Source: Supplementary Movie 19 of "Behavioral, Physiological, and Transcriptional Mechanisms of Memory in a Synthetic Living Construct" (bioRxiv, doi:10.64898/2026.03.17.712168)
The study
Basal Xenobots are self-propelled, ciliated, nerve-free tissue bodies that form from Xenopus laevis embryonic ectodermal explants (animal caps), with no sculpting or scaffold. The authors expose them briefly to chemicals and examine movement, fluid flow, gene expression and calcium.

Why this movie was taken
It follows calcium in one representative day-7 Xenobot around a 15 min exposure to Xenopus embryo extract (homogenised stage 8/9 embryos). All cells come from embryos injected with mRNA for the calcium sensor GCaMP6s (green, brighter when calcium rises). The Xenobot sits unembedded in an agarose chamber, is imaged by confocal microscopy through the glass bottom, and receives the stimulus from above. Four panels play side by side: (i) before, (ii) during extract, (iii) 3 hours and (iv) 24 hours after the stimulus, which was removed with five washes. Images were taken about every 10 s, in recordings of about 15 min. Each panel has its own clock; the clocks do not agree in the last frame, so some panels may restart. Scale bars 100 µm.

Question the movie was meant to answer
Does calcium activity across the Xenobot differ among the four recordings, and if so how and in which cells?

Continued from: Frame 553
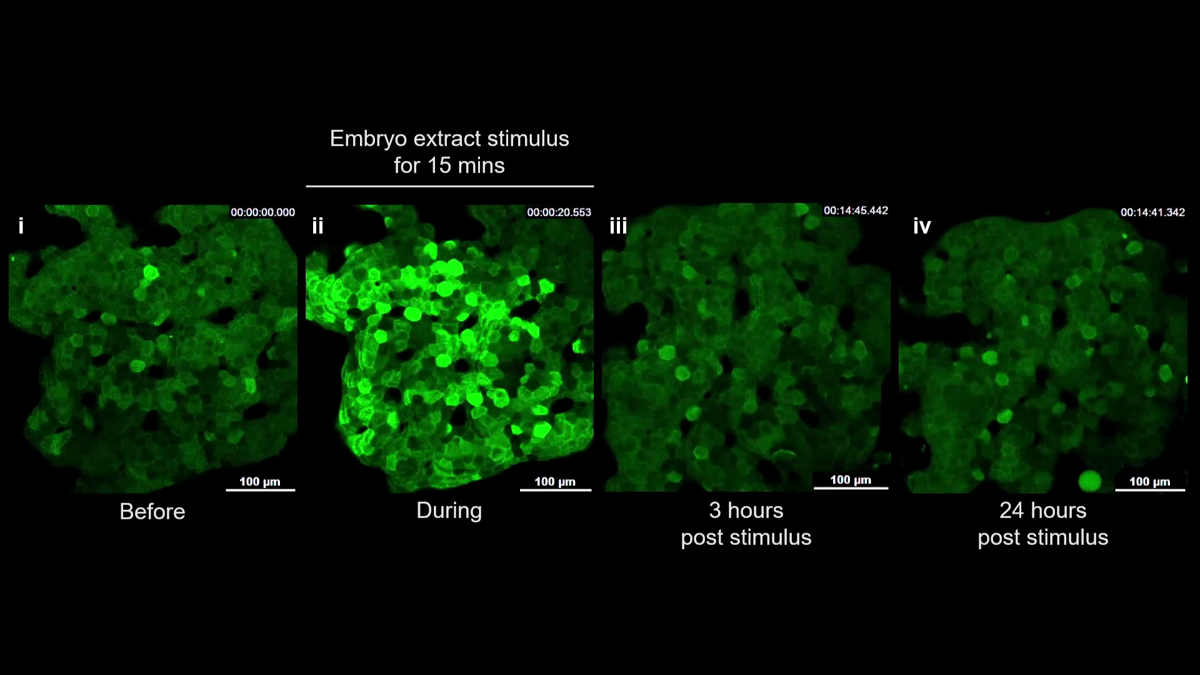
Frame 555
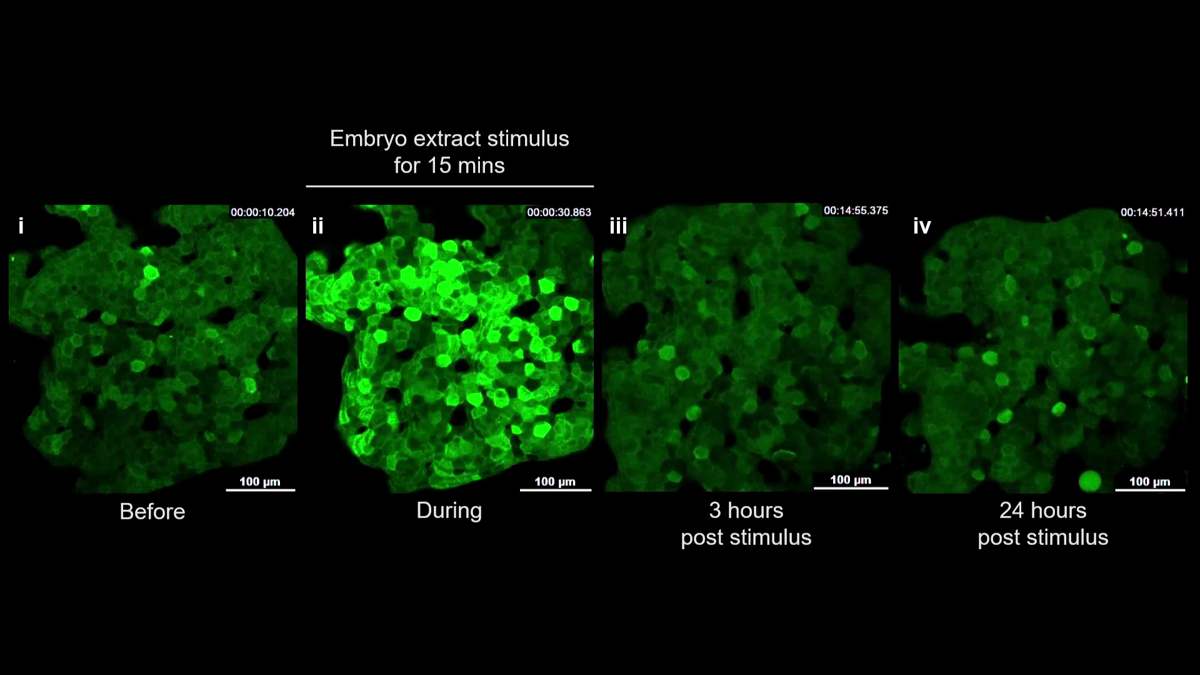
Under extract, the Xenobot shows no new response: the 20 to 30 s step of its calcium wave is replaying. Over this step recruitment is mainly filling in. In the far half, the compact cells that led at 20 s stay intense while the sheet cells between them rise, and a few more compact cells light nearer the far margin. Some sheet cells stay dark among lit neighbours, so receiving the signal is not enough. They may lack receptors, have little to release or carry less sensor. Meanwhile a row of cells in the lower middle is already easing, so clearance begins before recruitment ends.

In the pre-stimulus replay, a small cell close above the intense upper cell brightens by 10 s, as does another at the upper edge. Local coupling is possible, but the sheet stays unrecruited.

At 24 hours, the known compact cell below the centre brightens and an upper cell is already rising at 14:51, so the two overlap more than I first described. At 3 hours cells hold steady.

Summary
The Xenobot is a nerve-free epithelial body whose cells raise cytosolic calcium individually at rest and together under embryo extract. Before the stimulus, scattered, mostly compact cells pulse over tens of seconds to minutes while the sheet stays dim. As the extract recording opens, a group of cells at one margin is already high. The rise reaches about half the visible tissue by 10 s, nearly nine-tenths by 30 s, and the last far corner by about 0:50. Some compact cells light ahead of neighbouring sheet cells, which suggests an extracellular signal: extract itself or released ATP. *Xenopus* embryo lysate carries ATP and UTP that frog epithelium senses through P2Y2 (PMC12516192), so the two may be one signal. The shared rise eases over minutes while extract is nominally present. By 8 to 12 min it survives mainly as an upper band, where cells pulse out of step until 15:03, probably cycling calcium stores. At 3 hours the sheet is evenly dim with few flashes, apart from one local group response near 10:26 to 11:26. At 24 hours compact cells pulse repeatedly without recruiting the sheet. Later passes are replays.

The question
Yes, activity differs among the four recordings. The clearest difference is the tissue-wide calcium rise under extract, seen at 0:00, 0:10 and 0:30 and in no other recording; its decline shows at 12:08 and 13:41. Both compact cells and the surrounding sheet respond, compact cells most intensely. Clear single-cell flashes number about 120 before, 50 at 3 hours and 190 at 24 hours over a similar area, so firing is sparse at 3 hours and most frequent, in scattered compact cells, at 24 hours. Cell types cannot be named from GCaMP6s alone, and one Xenobot without a vehicle control cannot separate extract chemistry from fluid addition or establish lasting sensitisation. In the study's companion ATP movie, calcium also rises across a Xenobot but peaks near 3 min and ends by about 6 min, so ATP alone may account for only part of the longer extract response.

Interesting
Some compact cells light ahead of the sheet at 0:10 and 0:20. They may be a chemosensory type, such as ionocytes or small secretory cells. I am moderately sure that cells active beforehand respond more strongly, less sure of their lead: about a quarter precede their surroundings, against an eighth of random places, and most light within the same 10 s. Uneven sensor could exaggerate both. Test with faster imaging, a co-injected red reference protein, cell-type markers and apyrase to remove ATP.

The shared rise fades under extract while some cells keep pulsing. One far-half cell fires about every 20 to 60 s, roughly 20 times, against three before stimulus. This could mean receptor desensitisation with persistent store cycling. I am fairly sure of the pattern; bleaching is unlikely because the other sheets do not dim. Test by adding fresh extract late, blocking IP3 receptors or SERCA, or removing external calcium.

At 3 hours, adjoining cells along one upper arm rise together from 10:26, including sheet cells that otherwise stay quiet. I am confident of the event, but a local disturbance, a nearby damaged cell or lingering sensitivity could cause it. Test whether such events recur across many Xenobots and vehicle controls, with gap-junction blockers or suramin.

